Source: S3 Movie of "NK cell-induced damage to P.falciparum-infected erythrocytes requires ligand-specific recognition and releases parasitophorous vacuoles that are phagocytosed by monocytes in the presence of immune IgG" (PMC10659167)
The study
The authors mix primary human natural killer (NK) cells with human red blood cells infected by the malaria parasite Plasmodium falciparum (iRBC), in the presence of antibody that coats red cells, and ask what happens to the iRBC and to the parasite inside, which lies within a parasitophorous vacuole.

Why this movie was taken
It is one of the live-imaging examples used to follow single cells over time. NK cells are stained with eFluor 450 (blue) and iRBC with eFluor 670 (red), mixed at 1 NK cell to 3 iRBC with 2 µg/ml rabbit anti-RBC IgG. Propidium iodide (PI), present from the start, stains DNA only where membrane integrity is lost, and is used to report parasite damage; its display colour is not stated. Fluorescence appears overlaid on a transmitted-light image. Single panel, confocal, 37°C, one frame per minute; the printed clock runs from 0 to 70 min. Scale not given.

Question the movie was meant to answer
Do the NK cells contact iRBC, and do the appearance, red signal or PI signal of the iRBC and their parasites change over time, when, and where relative to NK cells?

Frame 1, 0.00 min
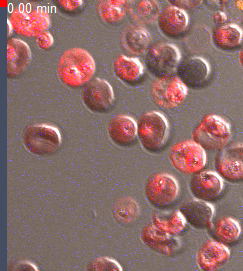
Human NK cells are being tested for antibody-dependent killing of red cells that carry *P. falciparum*. Anti-RBC IgG coats the red cell, and in other work the NK receptor CD16 (FcγRIIIa) binds the IgG Fc, triggering release of perforin and granzymes at the contact. Perforin opens the target membrane, so a red cell should lose haemoglobin and turn into a pale ghost. The parasite lies one membrane deeper, inside its vacuole, so lysing the host need not kill it. PI tests this separately: an enucleated red cell has essentially no DNA of its own, so PI staining inside one would point to parasite DNA exposed by a breached parasite membrane.

At the start, most red cells are intact, with the strong transmitted-light relief expected of haemoglobin-filled cells. Many carry granular eFluor 670 signal, often around a compact dark or refractile spot that is probably the parasite's haemozoin, suggesting later-stage parasites. The population is already mixed: a few cells are pale and flat with an internal body still visible, perhaps lysed before filming, and one patch cut by the field edge already carries a signal distinct from eFluor 670, possibly PI in a parasite damaged beforehand. Several dark, smooth cells carry little dye and may be uninfected or weakly stained. No cell shows convincing eFluor 450 signal above scattered speckle, so NK contact cannot yet be assigned. The bright eFluor 670 patches themselves cannot be read as PI.

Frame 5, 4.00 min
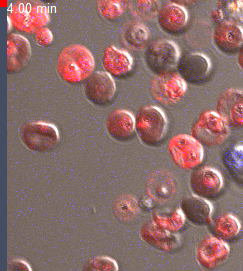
One infected red cell lyses suddenly. It pales at 1 min, and by 2 min its haemoglobin relief is gone, leaving a thin, weakly eFluor 670-stained ghost. A small refractile body remains inside, with another just outside, perhaps the parasite or its residual body and expelled material. Such a fast collapse fits a membrane breach that lets haemoglobin out. Schizont egress is an alternative, although no spray of merozoites is seen.

The first clear NK cell, eFluor 450-positive, enters at 1 min, elongates at 2 min and is rounder by 4 min. It stays separated from the lysing cell by an intact iRBC, so this lysis cannot be credited to it; earlier NK contact is unknown. A second iRBC, beside the NK cell at 2 min, is displaced by 4 min and shows a pale sector next to its dyed parasite. That sector was already there at 0 min, before any NK cell was in view, so the cell is a flat or cupped iRBC pushed aside rather than a target lysed by this touch. Neither parasite shows identifiable PI uptake.

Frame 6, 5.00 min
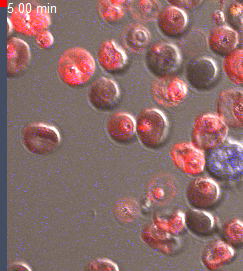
The NK cell now makes its first clear contacts. Within a minute it crawls in from the edge of the field, broadens, and presses against a strongly eFluor 670-labelled iRBC, whose facing side looks slightly flattened. It also abuts a second iRBC just above. CD16 binding to IgG on these cells could now start a cytotoxic synapse, but adhesion alone does not show that granules have been released. The first iRBC keeps its dye and relief, so there is no lysis yet, and the intact iRBC below is close without clear contact.

In the ghost that lysed by 2 min, the retained body shows eFluor 670 signal again after looking mostly refractile at 4 min. It was already dyed at 3 min, so it is probably a labelled parasite tumbling through the thin confocal plane. No signal distinct from eFluor 670 appears over it, so its membranes still seem closed to PI about three minutes after its host opened.

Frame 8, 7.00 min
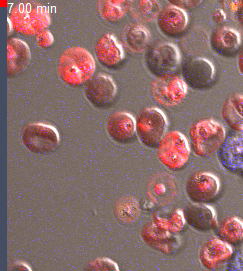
The NK cell's contact with the strongly dyed iRBC proves brief. By 6 min they have separated, and by 7 min this iRBC lies against the neighbouring red-cell pair. It goes from angular to smoothly oval but keeps its dye and relief, so this touch has not lysed it so far. CD16 engagement may have been too weak to hold it, or the crawling NK cell merely pushed it aside.

The NK cell stays against the upper iRBC as it shifts back toward the edge of the field. The paler sector of that iRBC now faces the NK cell, but the sector was present from the first frame, so it reflects a cup shape or a parasite filling one side, not damage by this NK cell. A second eFluor 450-positive NK cell arrives by 7 min beside another iRBC, which is still intact.

The body in the older ghost loses its eFluor 670 signal at 6 min and regains it at 7 min. A parasite drifting freely inside an emptied host, in and out of the confocal plane, explains this better than any change in its membranes.

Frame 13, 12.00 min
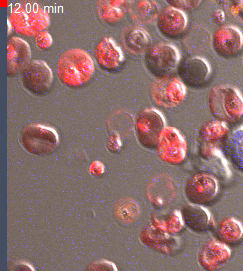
A second iRBC lyses abruptly, with no NK cell visibly touching it. The left cell of the neighbouring pair is full at 8 min, but by 9 min it is an empty, faintly eFluor 670-stained ghost with a compact, dye-labelled body at its lower rim. The body is probably the parasite, extruded or pushed to the edge. Delayed perforin damage, antibody-related fragility and egress all remain possible, though no merozoite spray appears. Another small, labelled body appears alone at 12 min, origin unknown.

The iRBC facing the NK cell holds its shape to 10 min, becomes angular at 11 min and is pinched at 12 min. It is squeezed between the NK cell and a newly arrived, ruffled cell without clear eFluor 450, perhaps another motile NK cell. This shows mechanical stress, not yet lysis.

The first ghost's body keeps shifting and flickering, further favouring focus over PI. A pale cell beside it has a signal distinct from eFluor 670, possibly PI, already present at 7 min.

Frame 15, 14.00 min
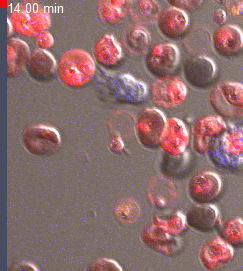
A new NK cell joins the search. An eFluor 450-positive cell appears at 13 min among the iRBC, probably settling from above because it was not seen crossing the field. It is stretched between an irregular iRBC and the intact cell of the neighbouring pair, and its flank nearly touches or brushes an already pale cell that holds a dyed parasite. By 14 min it has shortened into a blunt body with a thin tail near another bright iRBC, its front still close to the pale cell but separated by a narrow gap. This polarised crawling suggests brief probing, and none of these cells loses its haemoglobin relief or gains a new PI-like signal.

The NK cell at the edge moves over the pinched iRBC, which bends around it but keeps its dye. The ruffled body of 12 min is gone and the NK cell partly fills its place, so it may have been this cell's own protrusion. eFluor 670-coloured signal lies within the NK outline at 14 min; a spot of it was already visible there at 9–10 min, when most of the cell was out of view. An overlapping iRBC is likelier than uptake.

The possible PI-positive cell is essentially unchanged and has no NK contact.

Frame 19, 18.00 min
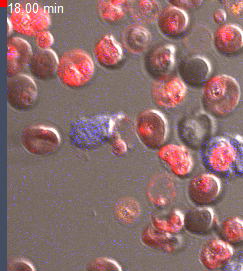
An NK cell now engages a red-cell ghost and its released parasite rather than an intact target. The NK cell seen at 14 min apparently squeezes out between two iRBC. Another is rounded at 16 min almost against the parasite-like body of the ghost emptied at 9 min, reaches toward it with a short process at 17 min, and by 18 min is elongated with a thin protrusion over the ghost's rim. IgG retained on ghost membrane could still engage CD16, but the contact follows lysis and cannot explain it. The body still carries only eFluor 670.

The NK cell at the edge carries the dyed body within its outline throughout, and its signal nearly encircles the body by 18 min. Chance overlap, which I favoured earlier, is now less likely than firm attachment or wrapping; uptake remains unproven.

The pinched iRBC rounds up by 16 min, so that squeeze was reversible. Its dye vanishes at 18 min, but its thick, blurred rim suggests lifting out of focus as much as lysis.

The pale iRBC that an NK cell brushed or nearly touched at 13 min gains a signal distinct from eFluor 670 over its parasite at 18 min, possibly early PI entry. A delayed effect of that passage is possible, but the cell was already pale; persistence must confirm the signal.

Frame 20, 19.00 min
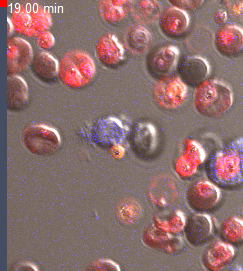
The parasite-like body released from the ghost that lysed at 9 min now probably loses its own membrane barrier. It carried only eFluor 670 at 18 min. By 19 min it has a strong signal distinct from that dye, matching the long-standing PI-like cell below, around a dark speck that is probably haemozoin. PI reaching parasite DNA is the best reading so far. The NK cell has contracted over the ghost, leaving a thin tail behind, and presses directly on this body. The body stayed PI-negative for about seven minutes outside its host with no NK cell near, then turned positive within about three minutes of this NK cell's arrival. Delivery of lytic proteins at the contact fits that order, although delayed breakdown of an exposed parasite remains open.

The pale iRBC flagged at 18 min keeps its distinct signal, strengthening the case for PI entry there without current NK contact.

The intact neighbour iRBC is apparently replaced by an undyed, thick-rimmed cell against the NK cell. The other undyed cell seen at 18 min is still present elsewhere, so this is probably the neighbour iRBC itself, lifted out of the confocal plane; its retained relief argues against lysis. The edge NK cell still encloses its dyed body.

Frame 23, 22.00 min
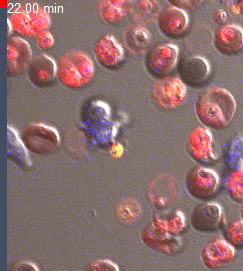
The NK cell keeps hold of the parasite-like body while withdrawing from the ghost it came from. The faint ghost is uncovered behind the NK cell by 21 min with no labelled body inside. The body stays on the NK cell's rim, and its distinct signal nearly doubles from 19 to 20 min, then holds a plateau through 22 min. A quick rise to saturation strengthens the PI reading: once the membrane opened, dye probably reached and filled the available parasite DNA within about two minutes. Antibody-coated remnants could tether the body, but the contact still does not prove the NK cell broke that membrane. The undyed cell beside the NK cell merges with its outline at 20 min, and a rounded body sits above it at 22 min, perhaps the same cell overlapping.

At the edge, the NK cell's dyed body slides to its margin by 22 min, so overlap or attachment now seems likelier than the wrapping I proposed. Another elongated NK cell apparently crosses the field within two minutes, trailing a tail and passing a PI-like cell without stopping. The nearby two-lobed iRBC deforms but keeps its dye. No new lysis is evident.

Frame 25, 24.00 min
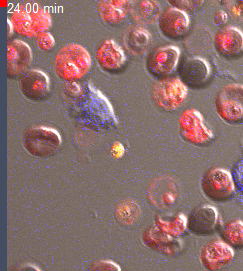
The central NK cell lets go of the parasite-like body by 24 min and crawls away. The body keeps its distinct signal with no NK cell touching it, so the signal belongs to the body itself and fits PI held on exposed parasite DNA.

This NK cell also provides the best candidate so far for lysis during contact. The thick-rimmed, undyed cell pressed against it at 22 min has lost its dark relief by 23 min, and by 24 min a pale, faintly dyed remnant holding a small refractile body lies against the NK cell. Perforin at the contact could release haemoglobin this quickly and leave a ghost with its parasite. However, I cannot follow this cell cleanly beneath the NK cell, so displacement or a focus change remains possible.

The NK cell near the dyed body has reached an iRBC with a clear haemozoin speck and stays beside it. That iRBC keeps its haemoglobin relief, as does the two-lobed one, which only turns and reshapes.

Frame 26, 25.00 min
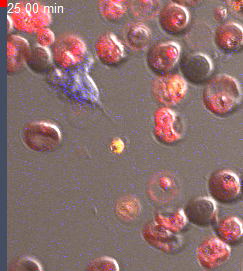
The central NK cell moves straight to another target. It crawls on and presses its broad front against the underside of the large, eFluor 670-bright iRBC, drawing out a thin rear tail. The small refractile body from the pale remnant now seems to lie at the NK margin, suggesting that the remnant was dragged along. This iRBC's dye becomes patchier where the NK cell abuts it, but its outline persists, so this is contact without clear lysis. The NK cell at the edge is no longer visible, and its haemozoin-bearing iRBC keeps its haemoglobin relief after that contact.

Without NK contact, the distinct PI-like signal strengthens modestly over one side of the pale iRBC near the two-lobed cell, consistent with continued PI entry, though rotation could contribute. The two-lobed cell drifts against it and rounds up, its dye now a crescent around a clear pocket; this looks like reshaping rather than lysis. The released parasite-like body stays bright, and the first ghost's body shifts to the opposite rim, so it moves freely inside.

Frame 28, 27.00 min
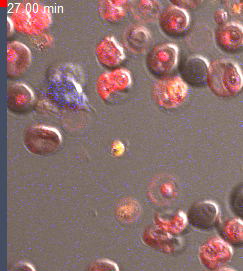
The central NK cell sweeps through two infected targets within a minute, and the smaller one is the likelier lysis. At 25 min a small, round, strongly dyed iRBC lies on the far side of the bright iRBC. At 26 min the NK cell's front reaches that small cell's margin as its dye falls and turns patchy, and by 27 min it is granular debris around dark specks with a faint PI-like tinge. Rupture during contact fits perforin release, but contact and collapse appear in the same frame, so the order is unknown and egress or fragility remain possible.

The bright iRBC engaged at 25 min also goes from view: its eFluor 670 signal and separate outline are gone by 26 min and the NK cell has rounded into its place. Its upper edge was already blurred at 25 min, and a pale, dye-poor dome sits at the NK cell's front at 27 min, so it may have been lifted above or hidden by the NK cell rather than lysed. Pale, granular material at the NK cell's flank is probably the remnant from 24 min, and the faint ghost beside it is probably the older one.

The large iRBC near the undyed cell shows a thin outline around a compartment holding a dark speck, probably parasite and haemozoin. It was already partly clear, so rotation competes with lysis, and no NK cell touches it. The two-lobed iRBC drifts away, keeping its dye. The older PI-like signals persist.

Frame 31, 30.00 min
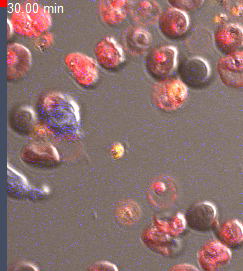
The central NK cell stays with its targets, and the pale remnant at its flank probably loses parasite membrane integrity. At 28 min this remnant is still pale and granular; at 29 min it gains the distinct PI-like signal, which condenses into a bright spot by 30 min against the NK margin. PI reaching parasite DNA during contact fits best, and delivery of cytotoxic proteins is possible. If this is the 24 min remnant, it had been lysed for about five minutes, so delayed breakdown could also explain it.

A second small body, beside an iRBC far from any NK cell, turns PI-like at 29 min, so this change does not require visible NK contact.

The central NK cell also slides over the old ghost, and dye-labelled material appears inside its front dome, perhaps remains of the iRBC lost at 26 min, overlapped or held.

Another NK cell crosses the lower field from 28 to 30 min, passing the older PI-like cell without stopping. The two-lobed iRBC becomes a filled oval, so its clear pocket was not lysis.

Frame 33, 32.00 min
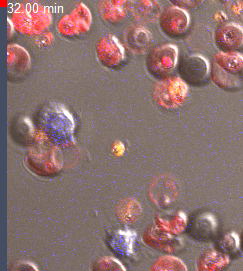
The central NK cell stays parked on its group of targets, rounding up instead of crawling on. The dye-labelled material in its front dome at 30 min is gone by 31 min and stays out of sight at 32 min. One confocal plane cannot tell whether that piece was dropped or is held just above or below it. The remnant at its flank keeps the distinct PI-like signal, but the bright spot spreads into a grainier patch; PI held on exposed parasite DNA still fits. On the far side of the remnant, a haemoglobin-filled iRBC has travelled with this cluster since 26 min. Its dyed parasite was visible through 28 min and is lost by 30–31 min while its thick, blurred rim persists, which fits lifting out of focus rather than lysis; it now lies almost against the NK cell. The iRBC below opens from a folded profile into a cup with a dyed spot, and its remaining relief favours turning over lysis.

The lower NK cell leaves by 31 min. At 32 min a ruffled NK cell lies between the older PI-like cell and an irregular iRBC, perhaps having settled from above. The PI-like signal preceded this arrival, so this encounter did not start it.

The formerly two-lobed iRBC becomes lobed again as it drifts away, confirming reversible shape change or tumbling. No new lysis is clear.

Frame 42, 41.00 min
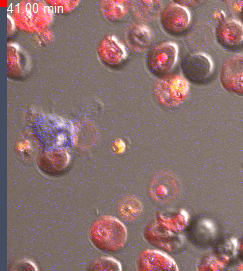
The central NK cell now gives the clearest contact-associated lysis so far. The iRBC carried on the cluster's flank since 26 min, blurred and undyed at 32 min, returns to focus by 34 min as a haemoglobin-filled cell pressed against the NK cell. Its eFluor 670-labelled parasite faces the contact at 35 and 36 min, and at 37 min the cell is still dark and full. By 38 min the haemoglobin relief is gone, leaving a faint, crumpled ghost with the dyed parasite still inside. At least three to four minutes of direct contact, after a longer stay beside the NK cell, followed by emptying within one minute fits perforin release, which is not itself seen. The parasite shows no clear PI-like signal before the NK cell spreads over it by 40 min, so host lysis came first and parasite damage is unproven.

The older PI-like remnant condenses into a bright body, then separates from the NK margin by 41 min. The NK cell keeps hold of the old ghost, while the cup-shaped iRBC beneath it rounds up and retains haemoglobin despite contact, so contact does not guarantee lysis. The second NK cell only passes through, leaving by 35 min.

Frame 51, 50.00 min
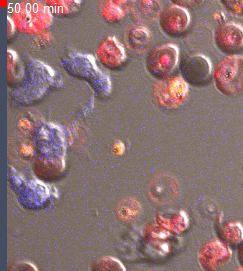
The parasite of the iRBC that emptied by 38 min probably loses its own barrier while the central NK cell stays fixed to its cluster. As the NK cell draws back, a granular body with a first PI-like tinge shows at its margin at 42 min and is clearly PI-like by 43 min. It dims at 44 min and persists from 45 min within a faint ghost. It lies on the same side of the older remnant as the parasite of the emptied cell did, so identity is likely, though the NK cell hid it at 40–41 min. That would put parasite damage about five minutes after host lysis. The older remnant's PI-like signal fades at 44–47 min and returns by 48 min, more like focus than loss of DNA. The haemoglobin-filled iRBC beneath the NK cell keeps its relief after prolonged contact.

Other NK cells now search the field: at least three more eFluor 450-positive cells crawl through from 44 min. The lower one shoves a dyed, haemoglobin-filled iRBC ahead of it from 46 to 48 min; that iRBC is gone by 50 min, but moving it out of view explains this better than lysis. Another brushes past the released PI-like body without changing it. By 50 min two NK cells touch or nearly touch iRBC in the upper cluster, with no haemoglobin loss there.

Near the lower cluster, a pale ring replaces an out-of-focus sphere at 45 min as an NK cell passes: possible lysis, or simple replacement. The first ghost's body only flickers with focus.

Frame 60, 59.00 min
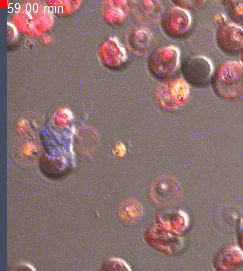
The crowd of searching NK cells thins out, leaving the central NK cell holding its cluster. The lower one and one of the two upper NK cells leave by 53 min. Another rounds up and moves to the field edge, where an eFluor 450-positive cell presses on a dyed, haemoglobin-filled iRBC at 54 min and spreads back into view at 55 min, before it too is gone by 57 min. That iRBC is still full when last seen, so its fate is unknown. The iRBC touched at 50 min in the upper cluster keeps its dye and haemoglobin relief nine minutes later, consistent with probing that did not lead to lysis.

A strongly eFluor 670-labelled rounded body comes into view on the central NK cell at 54 min, where a refractile cap had already shown at 52–53 min, and stays through 59 min. Its changing size suggests the top of an iRBC held partly out of the confocal plane. It could be the bright iRBC lost from view on this NK cell at 26 min, but it could equally have been picked up later; it shows no clear PI-like signal. The NK cell also clears the old ghost, which relaxes into a smooth, empty ring by 58 min as the wispy eFluor 450-positive material over it thins, probably a protrusion or membrane left behind.

The iRBC below loses and regains dye while keeping its relief, favouring focus or overlap over lysis. Both PI-like bodies stay within faint ghosts beside the NK cell, consistent with lasting parasite damage. No new lysis is clear.

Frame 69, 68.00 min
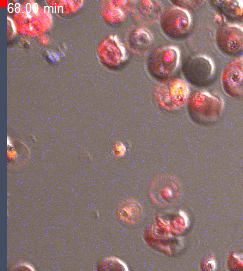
The central NK cell ends its long stay and crawls away with its cargo. It spreads over the upper ghost by 62 min, stretches toward the edge of the field by 64 min, and is gone by 68 min. The haemoglobin-filled iRBC is towed at its rear through 67 min with its relief intact, so firm attachment clearly need not cause lysis. Retained IgG–CD16 bonds could provide the tether. The old ghost is dragged along and has left view by 68 min, while one ghost with its PI-like body is left shifted toward the edge.

The dyed body riding on the NK front is nearly lost at 60 min, fills out at 61–62 min into a large, strongly eFluor 670-labelled cell, is nearly lost again at 63 min and returns at 64 min. Such swings fit an iRBC held above or below the NK cell and moving through focus, so losing a dyed cell from view on this NK cell is poor evidence of lysis. A PI-like spot at one side of it at 61, 62 and 64 min is separate from the two older ones. Parasite damage during contact is possible, though the spot may previously have been hidden.

A small eFluor 450-positive body, perhaps a fragment or thin slice of an NK cell, passes the PI-positive pale iRBC without changing it. A blurred sphere at 65 min is followed by a filled iRBC, consistent with settling. No new lysis is clear.

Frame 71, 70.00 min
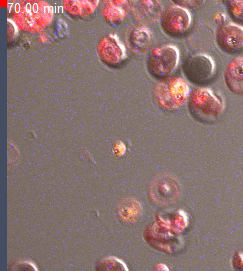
The central NK cell's former cluster finishes leaving. The last ghost of that cluster slides farther toward the edge from 68 to 69 min, and by 70 min only its faint rim is visible. It is probably still tethered to the departing NK cell, so its PI-like body has moved out of view rather than lost its stain.

The small eFluor 450-positive body travels to the strongly dyed iRBC group and rounds up beside it. That directed path favours a small NK cell or a slice of one over a passive fragment, but no lysis follows.

One haemoglobin-filled iRBC has a dyed body that shifts from its interior to its rim while its relief persists. Rotation, or a small particle moving over its surface, is likelier than parasite release. Its neighbour turns and turns back.

The released parasite-like body and the pale iRBC stay PI-like without NK contact. The released body's signal is now only about half its peak at 21–22 min although its eFluor 670 is undiminished, while the pale iRBC's signal is well above what it was then. Bleaching alone should dim both, so the free body is probably losing DNA or drifting partly from the plane. The first ghost's body loses its dye signal again, so it ends without convincing PI uptake: host lysis did not promptly expose this parasite's DNA.

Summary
Anti-RBC IgG should let NK cells grip red cells through CD16 and release perforin. The first barrier to fall is the red cell membrane, and the parasite's own membranes can fail later. Neither CD16 engagement nor perforin is visible here.

Two iRBC emptied into ghosts by 2 and 9 min without visible NK contact. NK cells made clear contacts from 5 min, many of them brief. One NK cell reached the parasite-like body released at 9 min by about 16 min; the body became PI-like at 19 min, peaked by 21–22 min and stayed positive, though fading, to 70 min. A central NK cell then worked through several targets: a possible lysis at 23–24 min, a small iRBC that collapsed as the NK front touched it at 26–27 min, and the clearest at 38 min, after at least three to four minutes of contact. A larger bright iRBC vanished at 26 min but may only have left the confocal plane. A remnant at the NK flank turned PI-like at 29–30 min, and probably the parasite of the cell lysed at 38 min by 43 min. More NK cells searched after 44 min and most had dispersed by 57 min. The central cell left by 68 min, towing an intact iRBC and ghosts.

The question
The movie answers it partly. NK contact is clear (5, 18, 24, 41 min). iRBC lose haemoglobin relief and most dye abruptly, within about 1–2 min, but only the 38 min event follows contact convincingly. The losses by 2 and 9 min show no contact. A probable PI signal appears beside NK cells (19, 29–30, 43 min), in a pale iRBC at 18 min about five minutes after an NK cell brushed or nearly touched it, and away from visible NK cells (at the field edge from the start, in a pale cell by 6–7 min, in a small body at 29 min). It follows host lysis by about 10 min in the best-followed cell and by about 5 min in two less certain ones. PI's colour is inferred, although the same signal appears in iRBC held by NK cells in two companion movies of this paper (S1, S2). Without perforin-blocked or NK-free controls the movie cannot show that NK cells caused the parasite damage.

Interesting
1. The parasite-like body in the first ghost shows no convincing PI uptake through 70 min, although its host lysed by 2 min and no NK cell touched it, whereas the body released at 9 min stayed negative for about seven minutes alone and turned positive within about three minutes of an NK cell's arrival. The parasite's membranes may need a separate attack; in other work granulysin and perforin act on different membranes and stages of infected red cells [PMC8170093]. Confidence is moderate for the difference, low for the cause. Test: vacuole and parasite membrane reporters, with purified perforin with or without granulysin.

2. One iRBC stayed attached to the central NK cell from about 41 to 67 min and was towed intact. Adhesion may be uncoupled from killing, through spent granules, parasite stage or weak CD16 signalling. Confidence is high for the intact towing, low for the cause. Test: image calcium and CD107a, varying antibody dose.

3. NK cells engaged and dragged ghosts that had already lysed. Retained IgG could turn ghosts into decoys that delay new kills, or bring NK cells to exposed parasites. Confidence is moderate for retention, low for its effect. Test: add preformed opsonised ghosts, block CD16, and measure detachment and killing rates.

